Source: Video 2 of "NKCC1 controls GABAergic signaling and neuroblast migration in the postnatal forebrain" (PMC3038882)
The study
The authors culture sagittal forebrain slices from 7-day-old C57BL/6J mice, keeping the subventricular zone (SVZ), the rostral migratory stream (RMS) and the olfactory bulb. They label neuronal precursors with lentivirus injected in the SVZ, and use drugs, RNA interference and electrical recordings to ask what the chloride cotransporter NKCC1 does in these cells.

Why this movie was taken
It shows the knock-down condition; a companion movie shows cells given a non-target control sequence. Cells here received a vector encoding GFP and a short hairpin RNA against NKCC1. The single greyscale panel shows fluorescence; bright cells are GFP-positive, transduced cells in the RMS. Images were taken every 20 min for 3 h with a 20x objective, and z planes were merged by maximal projection. For analysis the RMS was aligned with the x-axis; which side faces the bulb in this movie is not stated. No clock or scale bar is visible; days after injection are not given.

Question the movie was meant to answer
How do RMS neuroblasts carrying the NKCC1 shRNA move over 3 h, in speed and in direction along the stream?

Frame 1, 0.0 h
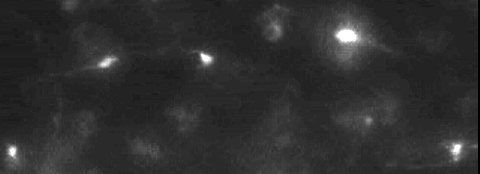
The rostral migratory stream carries young neurons born in the SVZ to the olfactory bulb, where they become interneurons. In adults, these neuroblasts glide along one another in chains ensheathed by astrocytes, but in the first postnatal week that glial tube has not yet formed (PMC9910579). Each extends a leading process, then pulls its nucleus forward in a jump, so movement is saltatory, often tens of micrometres per hour. NKCC1 imports chloride with sodium and potassium. By keeping internal chloride high, it lets GABA, released around these cells, depolarise them, and it may also aid the volume changes that moving somata need. The shRNA should deplete NKCC1, and the movie tests whether speed or heading suffers. GFP marks cells that received the vector; it does not measure how much NKCC1 remains.

At the start, a handful of sharply labelled, well-separated cells lie among fainter, blurred ones that are probably out of focus. Several keep a migratory shape: compact somata with a thin process lying roughly along the stream. The processes do not share one direction, since two neighbouring cells extend theirs one way while the brightest cell's points the opposite way. So the transduced cells can still polarise, but a single frame cannot separate leading from trailing processes, or moving cells from resting ones.

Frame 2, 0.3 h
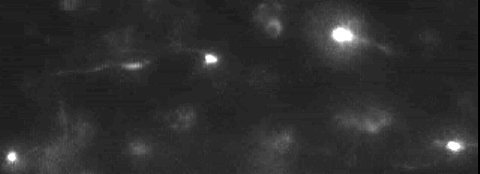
One transduced neuroblast makes a clear nuclear jump while its labelled neighbours barely move, so the shRNA vector has not abolished somal translocation in this cell. Its soma advances by about one and a half body lengths in 20 min, clearing its old position, and becomes slimmer and longer along the stream, with a short tip ahead. The long process stretches out behind, which identifies it as trailing, at least for this step; a recent reversal could also have turned a former leading process into a tail. In other migrating neurons, myosin II contraction behind the nucleus and microtubule pulling from in front drive such jumps, and probably do so here.

The next cell shifts slightly in the same direction, while the brightest shifts slightly the opposite way, each away from its visible process. These opposing shifts argue against simple slice drift, but are too small to call migration. Resting between jumps is normal, so this pause cannot yet be blamed on NKCC1 loss.

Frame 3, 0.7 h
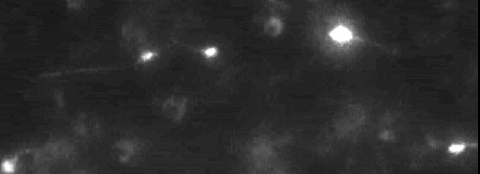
The neuroblast that jumped earlier keeps advancing the same way, so its translocation persists over two intervals despite the shRNA vector. It covers roughly another body length, partly across the stream, and its slim soma becomes compact and brighter. That shape fits the end of a nuclear step, when the cytoplasm gathers around the nucleus again, although a change in focal depth could also contribute.

Its rear process has not followed. The far end stays put or reaches slightly farther back, and no visible link joins it to the soma, so the connection has probably thinned below detection or left focus. An unretracted tail suggests that rear release lags behind soma movement, but this may be a normal delay.

A transduced cell at the field's border, on the side of the mover's tail, shifts by about half a body length or more with a process now visible behind it. It moves mainly across the stream and only slightly against the mover's direction, so it is weak evidence for an opposite heading along the stream. The labelled cell at the far border barely moves. The brightest cell also stays essentially in place, and the mover's neighbour shifts mainly sideways, adding little progress along the stream.

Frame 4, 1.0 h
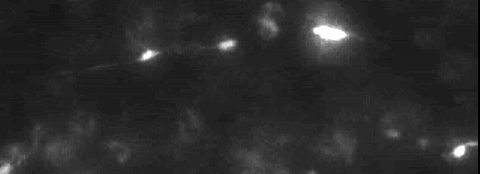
Two transduced neuroblasts that had been nearly idle now move, in opposite directions, while the earlier mover pauses. Translocation under the shRNA vector is therefore intermittent and cell by cell, and the earlier pauses were not permanent arrest.

The brightest cell stretches along the stream: its front extends by about half a body length or more, while its rear advances less. The process behind it now looks like a trailing one. This shape fits a nuclear step in progress, probably with soma and nucleus pushing into a swelling ahead, though saturated GFP hides the nucleus. The earlier mover's neighbour travels about a body length the other way, drawing out a thin process behind it.

The long-tailed cell barely shifts, yet its rear process again reaches the soma and its far end is shorter or dimmer. The tail was therefore probably never severed, and may now be retracting. Opposite headings persist, but without control cells they cannot yet be attributed to NKCC1 loss.

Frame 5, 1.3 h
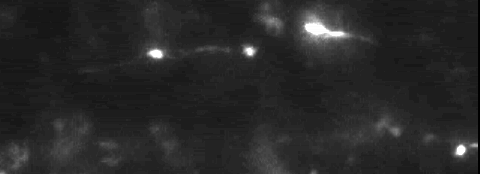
The brightest neuroblast completes the step it began in the last interval, and its neuronal neighbour makes a second, larger one the opposite way, so two cells carrying the shRNA vector sustain translocation over consecutive intervals. In the brightest cell, the bulk of the soma gathers at the front while the rear narrows into a thick, tapering trailing process. This supports the earlier reading of a nuclear step, probably with rear contraction squeezing the nucleus and cytoplasm forward, although saturation still hides the nucleus.

The neighbour advances well over a body length and rounds up. A beaded-looking strand lies behind it, probably its tail, but it could be the leading process of the long-tailed cell, since it runs between them.

That long-tailed cell creeps forward by about half a body length as its rear process fades and appears shorter, consistent with continuing retraction. The cell at the field's edge stays put. Motility persists, but headings remain divided.

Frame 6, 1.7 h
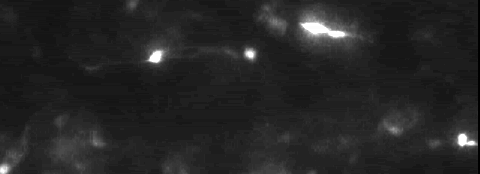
Most of the sharply labelled neuroblasts pause together, while the edge cell, still at the previous time point, moves about one body length. Its path runs mainly across the stream, so it travels without gaining much distance along it. The bright process beside it now abuts the soma as a short swelling. This may be cytoplasm drawn into the process or a neighbouring cell, so it does not reveal a new heading.

The brightest cell's soma hardly advances, but its front sharpens into a short tip, probably an early leading process probing ahead. Behind it, a second swelling is set off by a constriction as the tail dims. That could be cytoplasm still to be pulled forward, or a second cell lying against it.

The long-tailed cell and its neighbour rest, and the strand between them remains of uncertain origin. The long-tailed cell's rear process still reaches its soma, so retraction is incomplete. Pauses after steps fit saltatory migration and do not by themselves show an NKCC1 effect.

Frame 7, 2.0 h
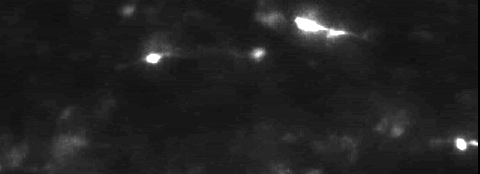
The neuroblasts leave their shared pause with small, partial advances, still in opposite directions. The brightest cell's soma moves forward by less than half a body length and fills its pointed tip, leaving a blunt front. This weakens the idea that the tip was a lasting leading process. Its rear swelling barely moves and the bridge lengthens, so either the cell is drawing its soma away from slow-to-release cytoplasm, or a second cell lies there.

The long-tailed cell's neighbour advances about half a body length the other way, dimming and losing its crisp outline, probably as it changes depth. The long-tailed cell itself makes no forward progress, but its visible rear process shortens markedly, so retraction can proceed while the soma rests. A brighter stub joins its front to the strand, favouring a leading process, although the neighbour's tail may still contribute.

The edge cell slips back across the stream, undoing about half of its previous sideways shift, so it is rocking in place rather than travelling. A faint process now reaches from it along the stream, away from the bright process; this may be a new leading process or a blurred structure already lying there. Motility persists under the shRNA vector, but net progress is modest.

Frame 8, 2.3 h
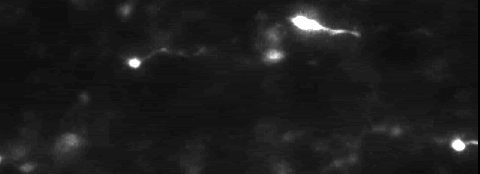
The long-tailed neuroblast reverses: its soma travels a little over one body length back along the path of its former rear process. The strand ahead of it now trails as a curved, beaded process still joined to the soma, while a gap separates it from the neighbour. That strand was therefore probably this cell's own leading process, and the earlier "tail" can no longer be read as simply being retracted, since it may have guided this return. Such a switch probably requires contraction and microtubule pulling to change ends. The neighbour advances about a body length the other way, which rules out drift.

In the brightest cell, the rear swelling flattens into a thin tail as the soma edges forward and fills out. This favours lagging cytoplasm drawn forward over a second cell. The edge cell rounds up and barely moves.

Reversal cancels part of the earlier progress, so motility and net travel separate in this cell. Control neuroblasts can also reverse, so one event cannot establish an NKCC1 effect.

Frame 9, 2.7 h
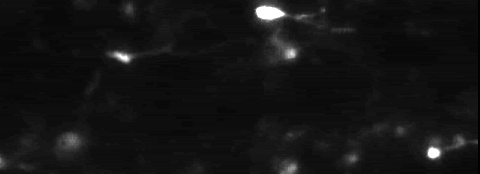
Three of the four sharply labelled neuroblasts now translocate in the same direction along the stream, so the shRNA vector has not abolished large steps, even late in the movie. The brightest cell makes its biggest advance yet, more than a body length. Front and rear move together this time, leaving a compact soma and a thinned, broken-looking tail. A faint streak remains near the tail's former path, probably tail material lagging behind or linked below detection.

The edge cell, nearly still before, jumps about two body lengths, now mainly along the stream. It leaves a thin process with a swelling near its former soma position, either residual cytoplasm or another cell.

The long-tailed cell continues its reversed course by nearly a body length, stretching a short tip ahead, so the turn was more than a brief recoil. Its old neighbour still goes the opposite way by about a body length. A blurred strand joins it from the side; this is more likely the out-of-focus cell that already lay beside it than its own tail, though the two cannot be separated here. Headings are less evenly divided but not uniform, and the bulb's side is unknown.

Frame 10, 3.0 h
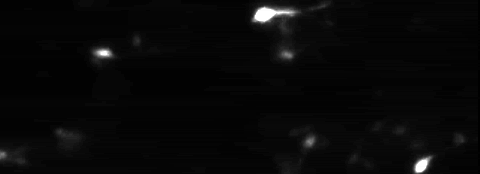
The neuroblasts end the movie still migrating, at different phases of their steps. The long-tailed cell advances about a body length along its reversed course, a third consecutive interval that makes the turn a sustained change of heading. Its soma becomes compact and its trailing process is no longer visible, which fits retraction, although faint structures dim generally here.

The edge cell also moves about a body length, obliquely across the stream, and elongates along its path with a short tail. The swelling it left stays in place with no clear link to the cell. The general dimming could hide a thin process, so the swelling may be a separate cell or cytoplasm still loosely connected to this one.

The brightest cell slows to a slight advance; its tail thickens near the soma, probably because cytoplasm is still trailing after the large step. The neighbour nearly stops.

Cells carrying the shRNA vector therefore remain motile, with pauses and variable headings. Whether NKCC1 loss slows or misdirects them requires population tracking against control cells.

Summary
Neuroblasts normally migrate through the RMS toward the bulb in saltatory steps: a leading process extends, the nucleus and soma follow, and the rear releases. NKCC1 loads them with chloride, which helps keep GABA depolarising. Cells carrying the NKCC1 shRNA vector still step, pause and change shape here. The long-tailed cell advanced about two and a half body lengths by 0.7 h, slowed, held processes at both ends at 1.7 h, then reversed and was almost back at its starting point by 3.0 h. Its neighbour set off between 0.7 and 1.0 h and kept one heading, slowing at the end. The brightest cell went the opposite way, stretching at 1.0–1.7 h, drawing its rear into a tail by 2.3 h and making its largest step by 2.7 h. The edge cell rocked back and forth across the stream until a late jump at 2.7 h. Labelled neighbours moving in opposite directions rule out slice drift as the cause.

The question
The movie answers this partly. The transduced neuroblasts move intermittently and without a common heading. From 0.0 to 3.0 h, the neighbour and the brightest cell each travel about five ordinary soma lengths, in opposite directions. The long-tailed cell covers about seven but ends less than one from its start. The edge cell gains distance along the stream only late, if the cell at 2.7–3.0 h is the same one. Net progress is thus at most one to two body lengths per hour. In the companion non-target movie, the two farthest-travelling cells keep one heading and cover roughly eleven to thirteen of their own body lengths in 3 h, about twice as far. That fits slowing after knock-down. However, other control cells there go the opposite way or stay put, so mixed headings alone do not show misdirection. In other control slices, about 70% of neuroblasts make net progress toward the bulb, at about 60 µm/h while moving (PMC4324876). NKCC block with bumetanide slowed interneurons in neonatal mouse cortex (PMC3236753). With a few cells from one movie per condition, no scale and unknown bulb side and knock-down levels, neither slowing nor misdirection can be firmly assigned to NKCC1 loss.

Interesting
1. The long-tailed cell reversed along its former rear process while keeping another at its front (1.7–2.3 h). A retained process may serve as a ready-made track for turning. The reversal is clear, but guidance is a guess. Imaging the centrosome and microtubules every few minutes, with laser cutting of one process, would test it.

2. The brightest cell's soma advanced ahead of a constricted rear swelling (1.7–2.0 h), which flattened into a tail by 2.3 h. Rear contraction or volume regulation may lag after knock-down. I am moderately sure this is one cell. Nuclear and myosin II markers, sparse labelling and an shRNA-resistant NKCC1 rescue would test it.

3. The brightest cell and the long-tailed cell's neighbour kept opposite headings from 1.0 h almost to the end, so a shared gradient did not impose one direction. Control cells also pass in opposite directions, so this need not reflect knock-down. They may read local contacts, or follow different neighbouring cells or radial glial fibres; at this age the adult astrocyte tube has not formed (PMC9910579). The divergence is clear, but its cause is not. Labelling glia and the unlabelled neuroblasts, with matched control slices, would help.

